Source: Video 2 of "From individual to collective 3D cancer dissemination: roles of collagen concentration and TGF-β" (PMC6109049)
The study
The authors embed H1299 cells, a human metastatic non-small cell lung cancer line, in collagen I gels inside microfluidic devices, and test how collagen concentration (2.5, 4 or 6 mg/mL) and the growth factor TGF-β affect the cells.

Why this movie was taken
It is one of three movies (Videos 1-3) cited for tracking of individual cells at different collagen concentrations. By its order it is probably the 4 mg/mL gel without TGF-β, but no label or caption confirms this. Single view, phase contrast, no fluorescent marker. The central channel holds the gel with the cells; posts (the bright trapezoids) hold the gel in place, and media channels lie on either side of it (above and below here). The focal plane is mid-depth, so some cells are out of focus. The methods give one image every 20 min for 24 h, starting about 24 h after seeding; the file repeats frames. No clock or scale bar is shown.

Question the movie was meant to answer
How do individual cells in this gel move and change shape over about a day, if at all?

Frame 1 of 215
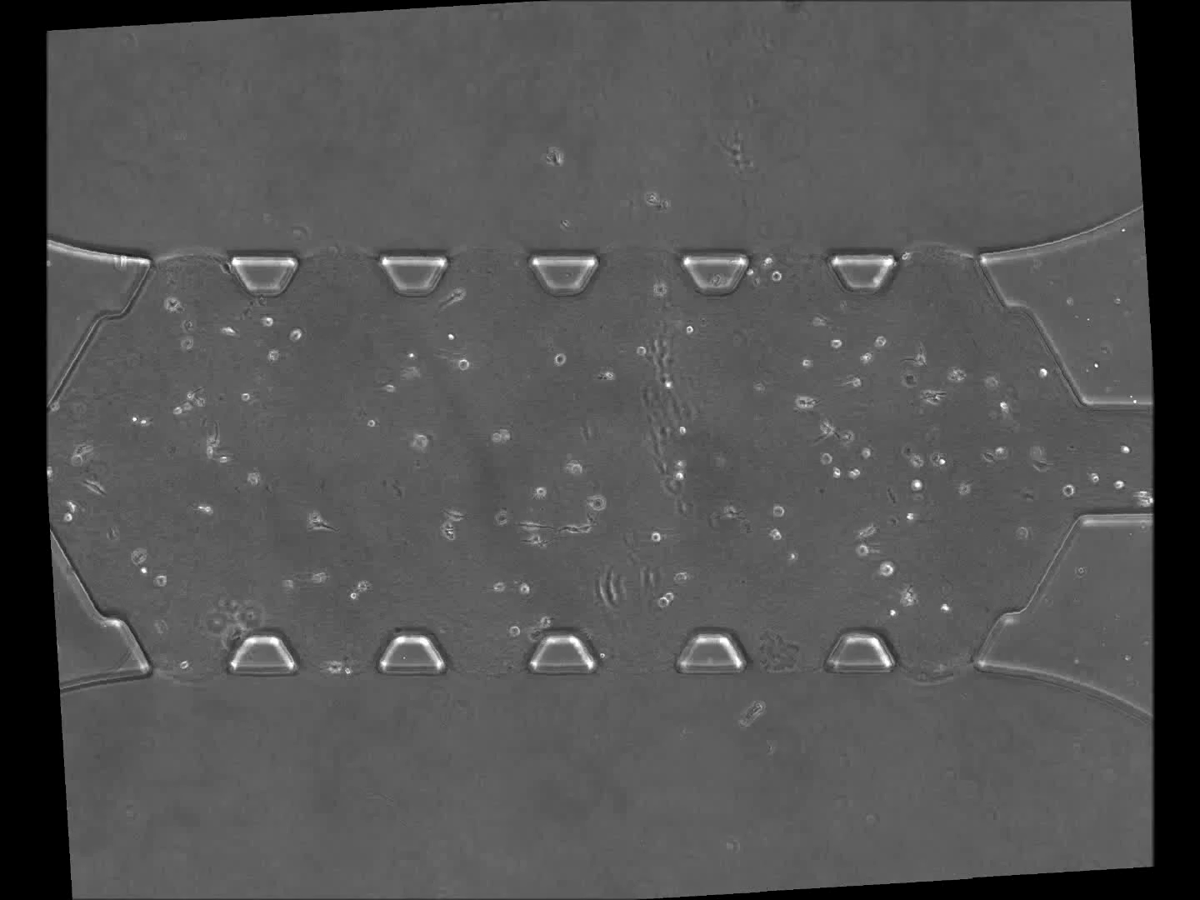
H1299 lung cancer cells sit singly inside a collagen I network, a simple stand-in for the stroma that a metastatic cell must cross. Each cell can grip the fibres through integrins, push out protrusions by polymerising actin and pull itself along by actomyosin contraction. In other 3D collagen work, a cell whose nucleus does not fit the pores must squeeze through, deform the fibres or cut them with matrix metalloproteinases. Denser collagen offers more adhesion sites but smaller pores and stiffer resistance, so the movie asks how far cells in this gel, probably 4 mg/mL without TGF-β, move and reshape over a day.

About a day after seeding, the population is mixed. Many cells are still compact and round, refracting brightly in phase contrast, which suggests they have little spread contact with fibres, although some could be dying or dividing. Others have already engaged the matrix: several are spindle-shaped or carry thin processes, notably among the cells toward the right end of the gel. Most cells stand apart, so any movement should be largely individual rather than collective. A few cells or fragments lie in the media channel beyond the posts; whether they escaped the gel or were left there at loading cannot be told. One frame cannot show which cells are motile.

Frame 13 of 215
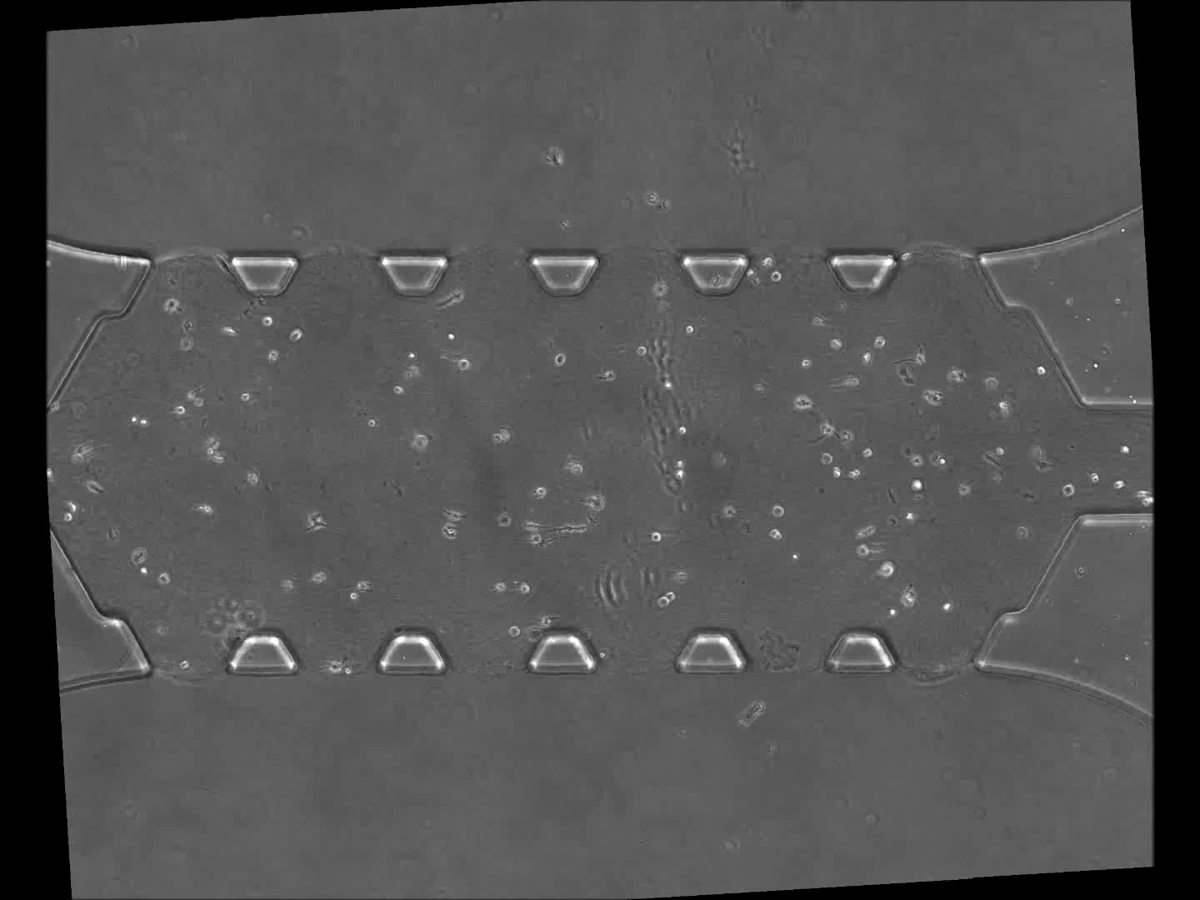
The cells are remodelling their grip on the collagen more than they are travelling. The picture changes only every four or five frames, so this file holds about 50 distinct images; at 20 min each, only two new ones, or about 40 min, have passed, and most cells lie well within one cell diameter of where they began.

The spread cells change most. Toward the right end of the gel, a cell with several processes has drawn in to a more compact body, while a neighbour close by looks more elongated. On the left half, a small spindle cell beneath the second upper post has rounded up and shifted by about half its width. Such shortening probably reflects actomyosin contraction with release of adhesions, though cell turning or focus could contribute.

One faint cell near the inlet at the right end behaves differently: it comes clear of an elongated neighbour, the first sign of a cell actually leaving its place, although it lies out of focus.

Most bright, round cells keep both shape and place, so they are probably not pulling effectively on fibres; confinement, weak adhesion or poor viability could each explain that. There is no shared direction, which supports individual rather than collective behaviour.

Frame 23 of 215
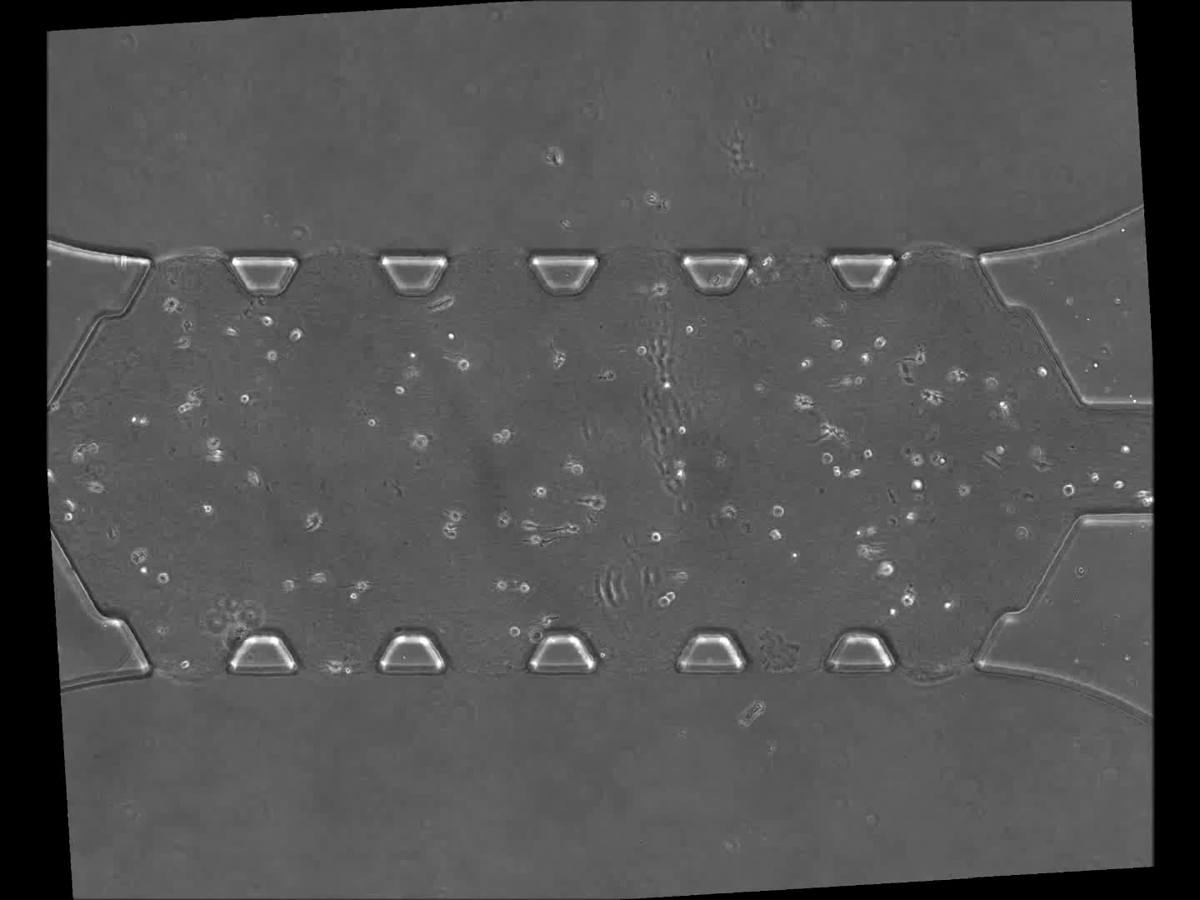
The spread cells keep cycling between extension and retraction, mostly in place, over three new images, or about an hour. Toward the right end of the gel, a cell with a compact body has fanned out several short processes toward its close neighbour, so the pair now almost touch. The body barely advances, so the cell is probably probing fibres with actin-driven protrusions that have not yet become traction. Near the left end, by contrast, a short elongated cell has drawn in to a small bright body.

A few cells do travel. The faint cell near the right-hand inlet crosses more than two cell widths, roughly one width per image, while staying compact; it is out of focus, so it may be crawling in a looser layer of gel or along the chamber surface. The elongated cell beside the second upper post slides about a cell width along its own long axis, deeper into the gel and in beneath the post, consistent with mesenchymal-type movement guided by fibres or a gap in the gel.

One round cell beside the fourth upper post loses its bright rim in a single image but leaves a dim outline at the same spot, so it probably tilted out of focus or flattened rather than crawled away. Most other round cells still stay put.

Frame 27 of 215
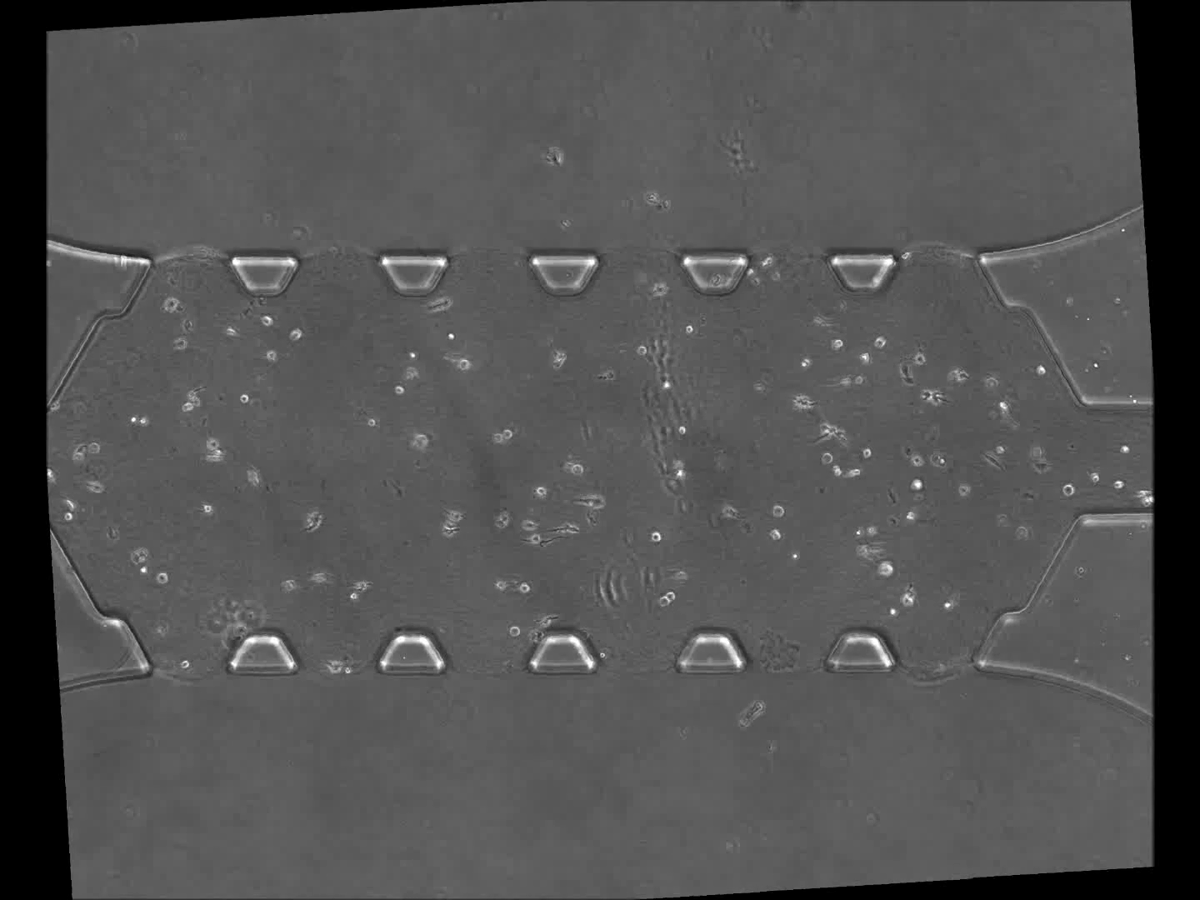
The population stays essentially in place over this short stretch, only one new image, or about 20 min. Both round and spread cells largely keep their positions. Along the lower left of the gel, even cells with visible processes hold nearly the same outline, so their adhesions to the collagen are probably stable for now, with any traction roughly balanced rather than producing net advance.

The faint cell near the right-hand inlet is the exception: it moves on by about another cell width and starts to turn, so a directed run is possible in this device even while neighbours are fixed. The elongated cell beside the second upper post creeps a fraction of its width farther the same way, deeper beneath the post, so its slide slows rather than reverses. Toward the right end, one irregular cell among the spread group looks narrower, which could be retraction or a change of focus. The multi-process cell nearby keeps its arms extended without moving its body. This fits intermittent migration in a few cells and anchorage in most, though one interval cannot establish the rhythm.

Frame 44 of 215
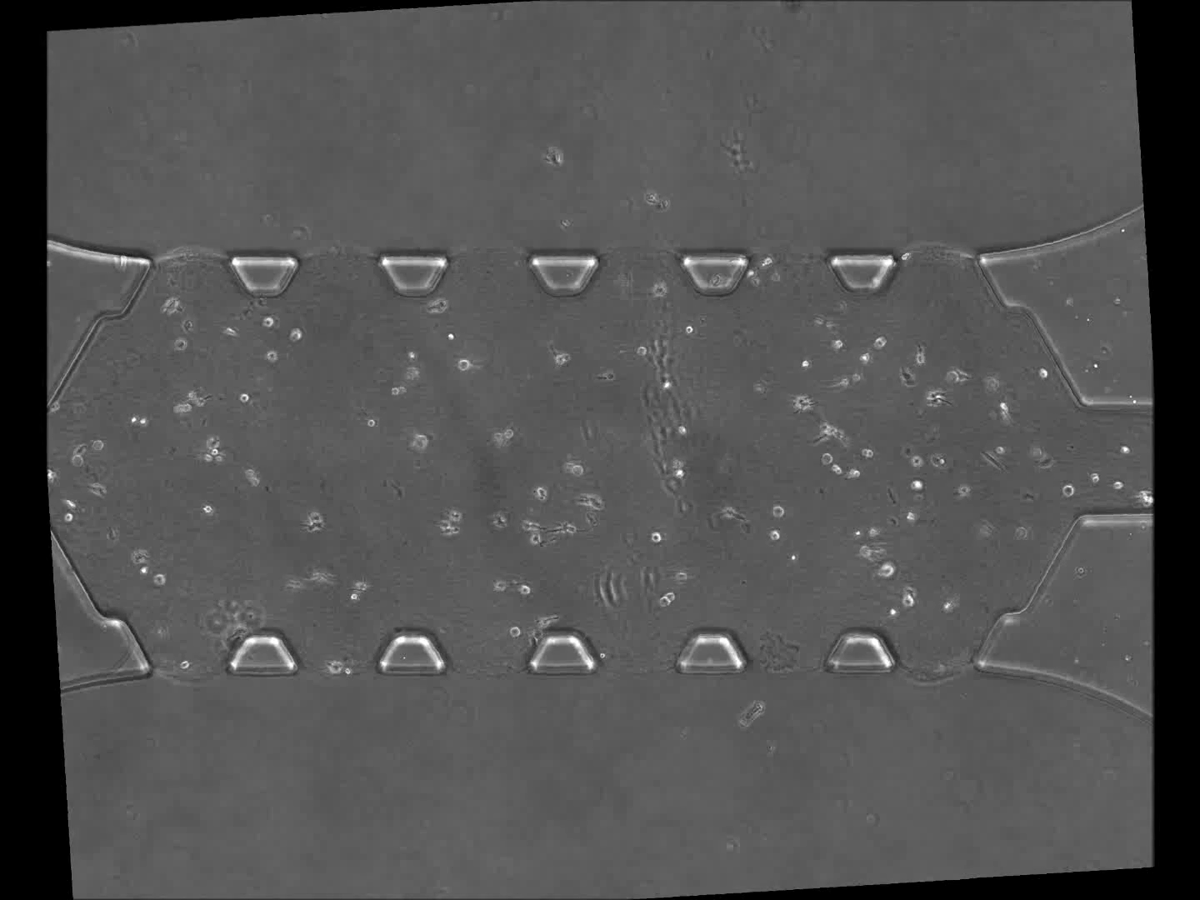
The cells keep reshaping faster than they relocate, over four new images, or about 80 min. Beneath and left of the second upper post, a single round cell becomes two smaller, touching round bodies in one step, and they stay paired. This is probably a division, although cell fragmentation or an overlapping neighbour could look similar. In the upper part of the right-hand group an elongated cell likewise resolves into two small bodies. If these are divisions, at least some cells here are viable and cycling, not simply dying or failing to grip the collagen.

A round cell to the right of the first pair withdraws its thin processes on one side and puts out new ones on the other, so its body stays fixed while its polarity flips.

In the left half, one cell of a close pair first rounds, then stretches sideways, while its partner extends new processes, so rounding there is reversible. The elongated cell beside the second upper post shortens without travelling. At far left, a round cell comes clear of its elongated neighbour by a fraction of a width. The faint cell near the right-hand inlet moves about one and a half widths, then slows and spreads short processes. Most other cells stay within about one cell width, with no shared direction.

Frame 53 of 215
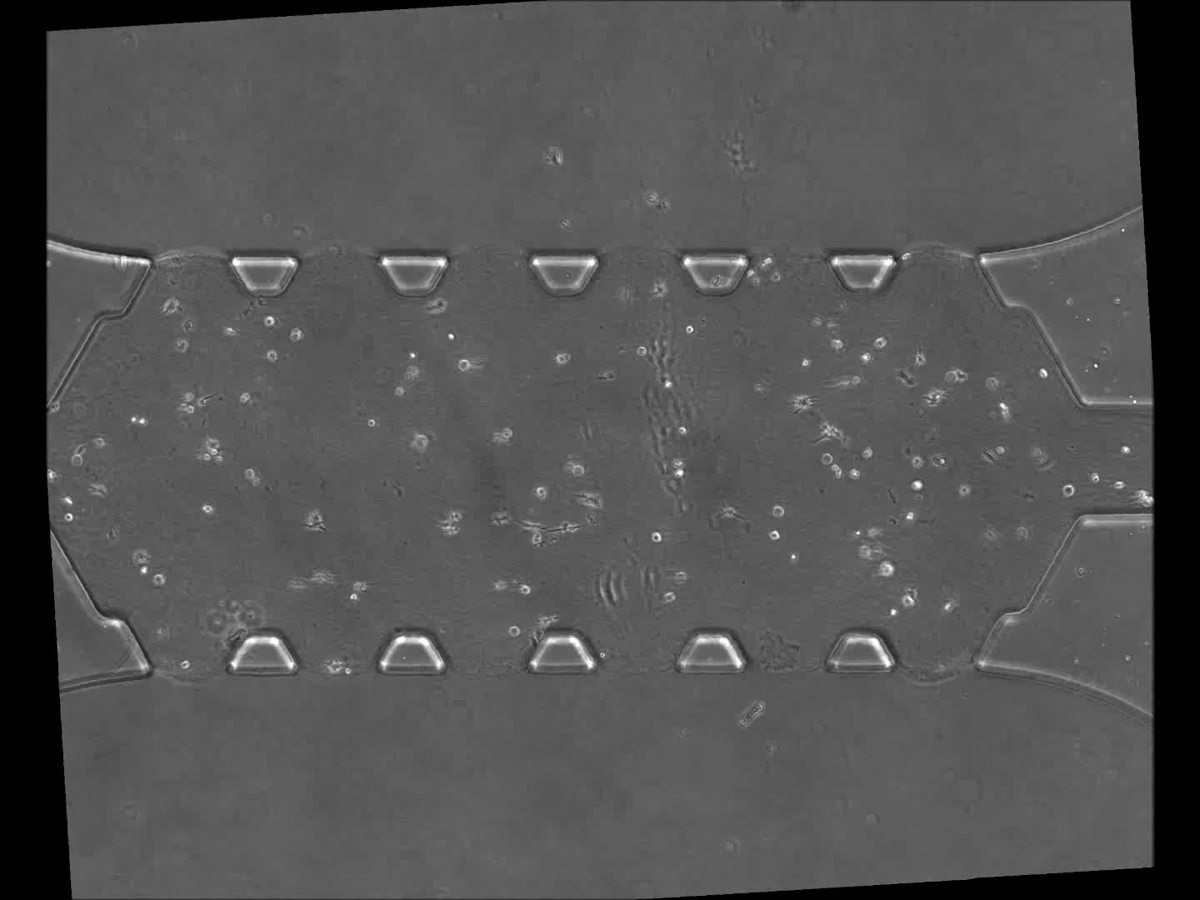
The cells keep trading round for elongated shapes in both directions, over two new images, or about 40 min, while their bodies advance little. In the middle of the gel, a compact cell stretches sideways and draws out thin processes. Just beside it, a rounded cell lengthens toward its neighbour until the two form an almost continuous strand. Actin-driven extension along fibres probably underlies both, perhaps along collagen aligned by the cells' own pulling, though fibres cannot be resolved here.

Other cells retract. Beneath the third upper post, a cell loses its remaining visible process and becomes round and bright, which fits either adhesion release or mitotic entry. Toward the right end, a spindle-shaped cell shortens, while the star-shaped cells keep their arms without advancing. The faint cell near the right-hand inlet pauses with its short processes spread.

The suspected daughter pair left of the second upper post now looks like one blurred body. One daughter probably lies above the other or out of focus, so the division reading stays open. Beside the fourth upper post, the round cell that had dimmed begins to sharpen again at exactly its old site, which shows that it never left and that focus or flattening hid it.

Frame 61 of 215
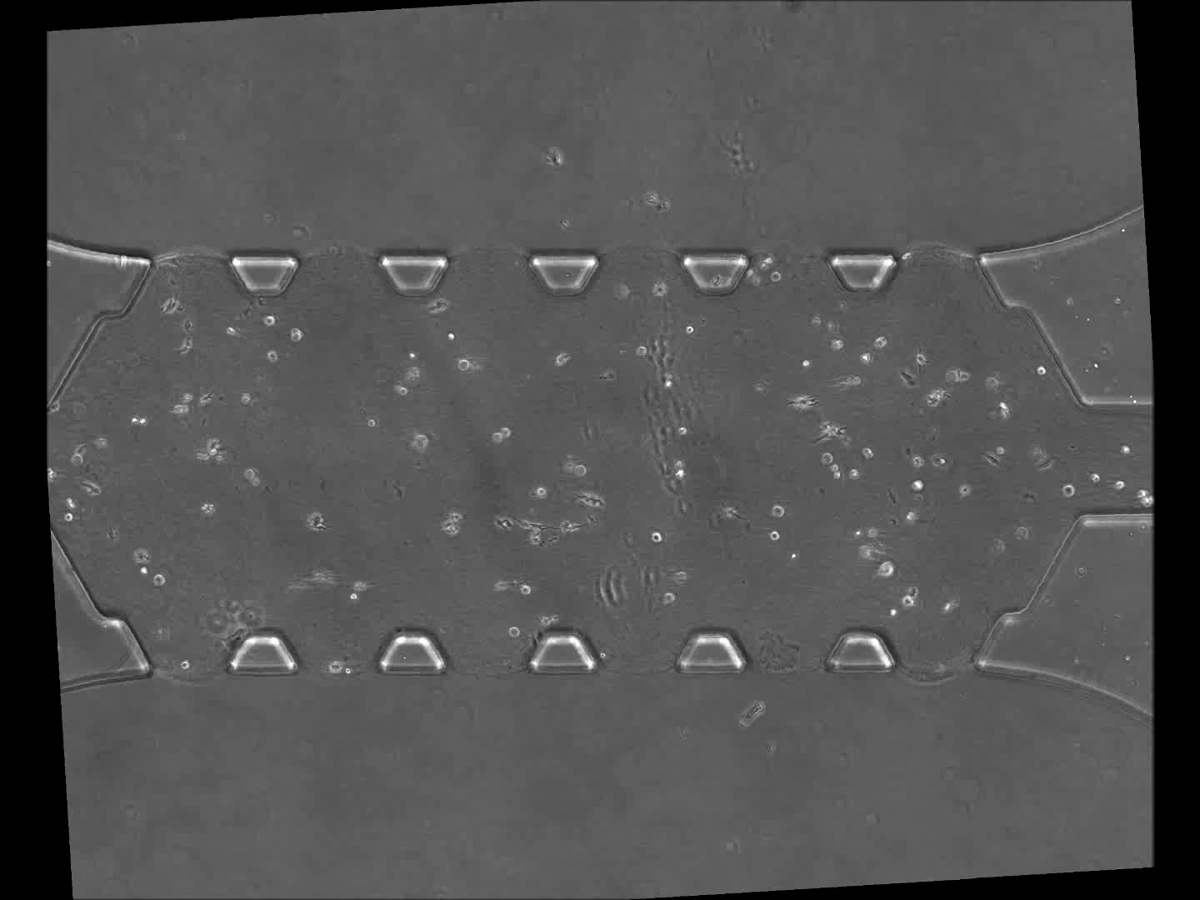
The cells keep redistributing their protrusions without moving their bodies far, over two new images, or about 40 min. Toward the right end of the gel, the upper star-shaped cell, which had short processes all around it, becomes narrower with most of its extensions along one axis, and its close neighbour also stretches. This suggests a shift from probing in every direction toward bipolar polarity, perhaps because adhesions on a few fibres are being reinforced while the others are lost. Neither cell yet travels along its new axis.

The round cell beneath the third upper post elongates again, so its earlier rounding was more likely reversible contraction or adhesion release than mitosis. Left of the second upper post, the suspected daughter pair shows two bodies again, which favours division over a passing flicker. In the left half, a compact cell roughens into short processes, so some round cells can still engage the matrix.

In the middle of the gel, the strand-forming cells remain aligned, and the cell at its left end reaches closer to them. The faint cell near the right-hand inlet turns and moves on by about one width. Most isolated round cells stay put.

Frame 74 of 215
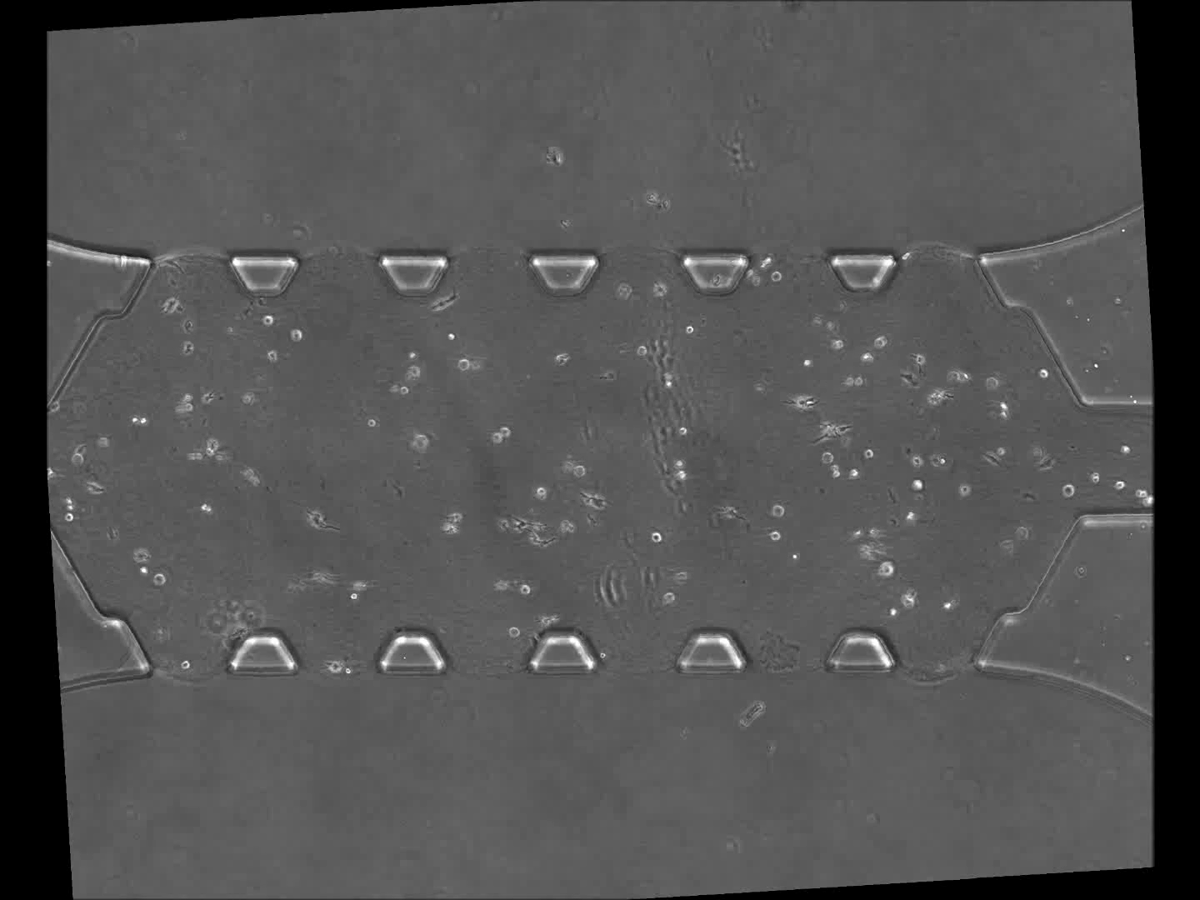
The cells are still switching between polarised and contracted states, with little net travel, over three new images, or about an hour. In the left half, the cell that had only roughened into short processes draws out one dominant process on its right while its body stays put, probably because actin-driven protrusion has become focused along a fibre before traction has moved the nucleus. Farther left, an irregular cell instead contracts into compact, bright lobes; retraction is likely, though blebbing or division cannot be excluded.

The cell beside the second upper post lengthens again and tilts toward the gap between posts, so its earlier shortening was reversible. In the middle of the gel, the strand breaks up as its right-hand cell rounds off, which argues that the alignment was a transient association rather than stable collective migration.

The short bright cell beneath the first upper post fades in a single image at the end of the interval, leaving a faint smudge; it may have left the focal plane or lysed. Most isolated round cells remain stationary.

